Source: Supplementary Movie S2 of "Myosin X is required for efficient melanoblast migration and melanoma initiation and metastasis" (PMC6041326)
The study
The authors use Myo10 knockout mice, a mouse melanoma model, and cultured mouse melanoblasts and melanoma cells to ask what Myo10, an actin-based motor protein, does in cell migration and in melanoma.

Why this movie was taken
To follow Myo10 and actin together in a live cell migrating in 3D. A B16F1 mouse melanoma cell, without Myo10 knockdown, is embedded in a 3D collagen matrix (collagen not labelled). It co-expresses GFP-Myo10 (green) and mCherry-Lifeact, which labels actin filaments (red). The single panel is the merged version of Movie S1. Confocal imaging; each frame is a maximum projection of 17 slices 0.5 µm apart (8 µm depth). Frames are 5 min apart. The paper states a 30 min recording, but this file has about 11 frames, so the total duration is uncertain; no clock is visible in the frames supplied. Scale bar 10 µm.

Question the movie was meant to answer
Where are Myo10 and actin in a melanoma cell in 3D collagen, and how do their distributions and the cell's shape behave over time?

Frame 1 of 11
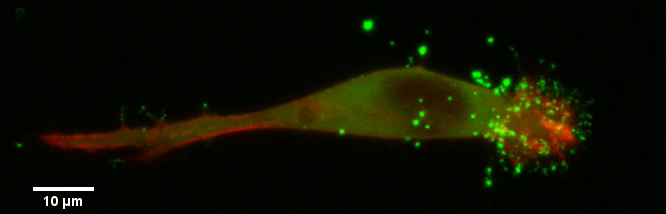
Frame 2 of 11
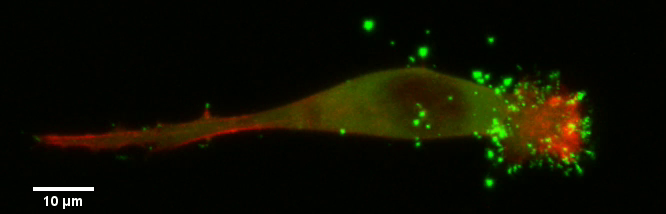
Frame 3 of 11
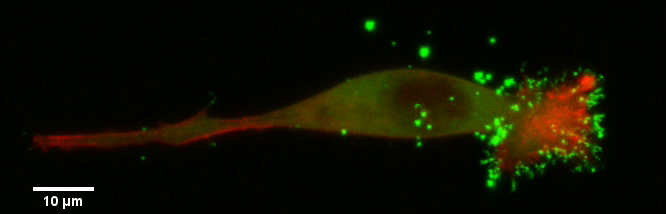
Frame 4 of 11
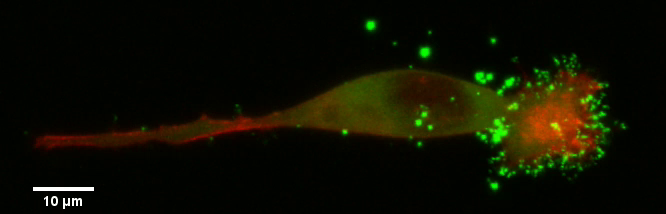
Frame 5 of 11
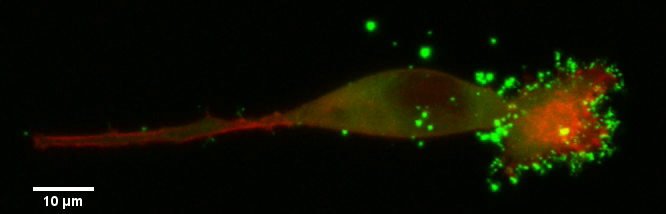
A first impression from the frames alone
Front-fringe Myo10 puncta may mature into fixed spots that the cell then passes. Seen: several fringe puncta stop moving while the margin rearranges around them. One round spot on the upper flank of the front holds position from about frame 5 to frame 11. The large spot on the upper side near the neck holds from about frame 2 onward and looks larger and rounder later. One on the lower flank holds for about frames 6-9. The spots over the nucleus do not follow its roughly 4 µm advance, and a spot at the rear lower edge of the body in frame 1 is left outside the cell by frame 11. Established: in other cells Myo10 filopodium tips can carry integrins and become adhesive. Inference: there is an age gradient, with small streaky changeable tips at the front, large round fixed spots at the neck and under the body, and release at the rear. The thin process carries few such spots, so they would have to be lost or left behind before then. This would make Myo10 tips a laid-down set of footholds as well as exploratory tips.

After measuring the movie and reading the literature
Cell slides past fixed Myo10 spots
In one melanoma cell crawling in collagen, several large Myo10 spots stayed fixed relative to the surroundings while the nucleus and cell rear slid past them, but no spot was followed from the flickering front fringe into that fixed set.

The main proposal, that Myo10 tips at the front ripen into fixed footholds, was not shown. What is real is that some Myo10 spots stay put in the surroundings while this one melanoma cell crawls past them.

Four green spots well off the cell move together to about a tenth of a pixel and serve as a gel reference. Against them, 5 of 10 spots in the body region hold position for all 11 frames to within 0.03 µm; four overlie the nuclear region and one lies at the rear edge. Meanwhile the nucleus advances about 3 µm and the rear shoulder nearly 8 µm, leaving that one rear spot outside. These spots are not carried by the cell.

Persistence also differs by region. In the front zone 16% of puncta are found in place five minutes later, against 51% at the neck and 72% in the body; chance gives at most 6%. The difference remains among well-separated spots and among bright ones. It is not a simple age gradient, because tail spots are as short-lived as front ones (13%).

The link between the two sets is weak. Of 310 tracks born near the front, ten last at least fifteen minutes, against 0.4 by chance. Of those ten, two end brighter by more than a fifth, four change little and four dim. The best example, on the upper flank, becomes large between frames 4 and 5, when several small spots may have merged, and then holds. Another grows and dissolves. None of the 310 reached the neck zone, but the front advanced only about 6.5 µm, so the movie could hardly show it. Separate populations explain the counts about as well.

Debris remains a rival, especially for over-nucleus spots, which show no growth and are as rigid as spots off the cell. It fits poorly for a neck spot that gains 53%. One off-cell spot vanishes in frame 8 and a smaller one later appears at its site; the actin strand there is equally strong in earlier frames, so its role is unknown.

The source already says larger puncta behind the leading edge are stable, and Fig. 7B marks them. Fig. 6 and the supplement add nothing on this. In 2D, stabilised Myo10 filopodia are known to seed adhesions, and overrun filopodial adhesions grow or dissolve. What is left is a measured 3D example of a cell passing fixed Myo10 spots, in one cell; S1 is the same recording. Whether the spots are adhesions is untested.

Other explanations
1. Separate populations: stable shaft clusters form in place, front tips do not mature. For: of 19 persistent spots alive at frame 11, 6 were present at frame 1, 6 arose at least 60 px behind the front, 7 near it; 0 of 310 traversed the gap. Against: 1 front-born spot becomes large and fixed. About 0.4.
2. Inert debris, shed membrane or overexpression deposits stuck in the gel. For: off-cell spots lack clear Lifeact signal and the three small ones dim 27-43%; the over-nucleus spots are as rigid as off-cell ones, and their intensity is flat or falls at most about 11% (0.89-1.10, some saturated), so growth is not seen there. Against: the neck spot gains 53%, and some spots are lost or return. About 0.25 overall, about 0.45 for over-nucleus spots.
3. Internal vesicles or aggregates. Against: fixed while body and nucleus move; 1 ends outside. About 0.05.
4. Drift, chance linking, brightness or crowding. Each tested and insufficient. About 0.03 for the fixed body spots.
These overlap between spot groups and do not sum to one.

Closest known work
Nearest: PMC6041326 (source, opened passages), which already reports the stable large puncta in this cell. Left as new: fixity measured against off-cell references, and the nucleus and rear passing fixed spots.
PMC6345628 (opened passages): in U2OS on fibronectin, stabilised MYO10 filopodia seed paxillin clusters that form focal adhesions as the lamellipodium advances. Same idea; 2D, and paxillin rather than Myo10 is carried into the adhesion.
PMC4167701 (opened passages): filopodial integrin adhesions grow or disassemble when overrun. Same fates; no Myo10, 2D.
PMC5651867 (opened passages): Myo10 gathers at nascent adhesions then starts filopodia; opposite order.
PMC11527427 (opened passages): more Myo10 goes with slower filopodial dynamics; fits bright spots being more persistent.
PMC6689027 (opened passages): Myo10 patches and force-dependent filopodial adhesion.
PMC8456781, PMC9950420: abstracts from search only (active integrin at Myo10 tips; migrasomes).

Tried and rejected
Rejected: stage drift, chance linking, brightness and crowding as full causes of the gradient; an illumination fault at frame 8 (neighbours and cytoplasm remain). My own first wording, that a few front tips brighten into fixed spots, was narrowed after the per-track test: 2 of 10 gain, 4 of 10 dim. My reading that an actin strand removes and restores the off-cell spot was dropped because the strand is not specific to frame 8. Bleaching as an exchange clock is unreliable (saturation, unknown display scaling). S1 scale-bar detection failed; registration by correlation was used. Neck stays near x486-499, so a fixed matrix constriction is not excluded. Searches found no direct match for Myo10 sites left or reused.

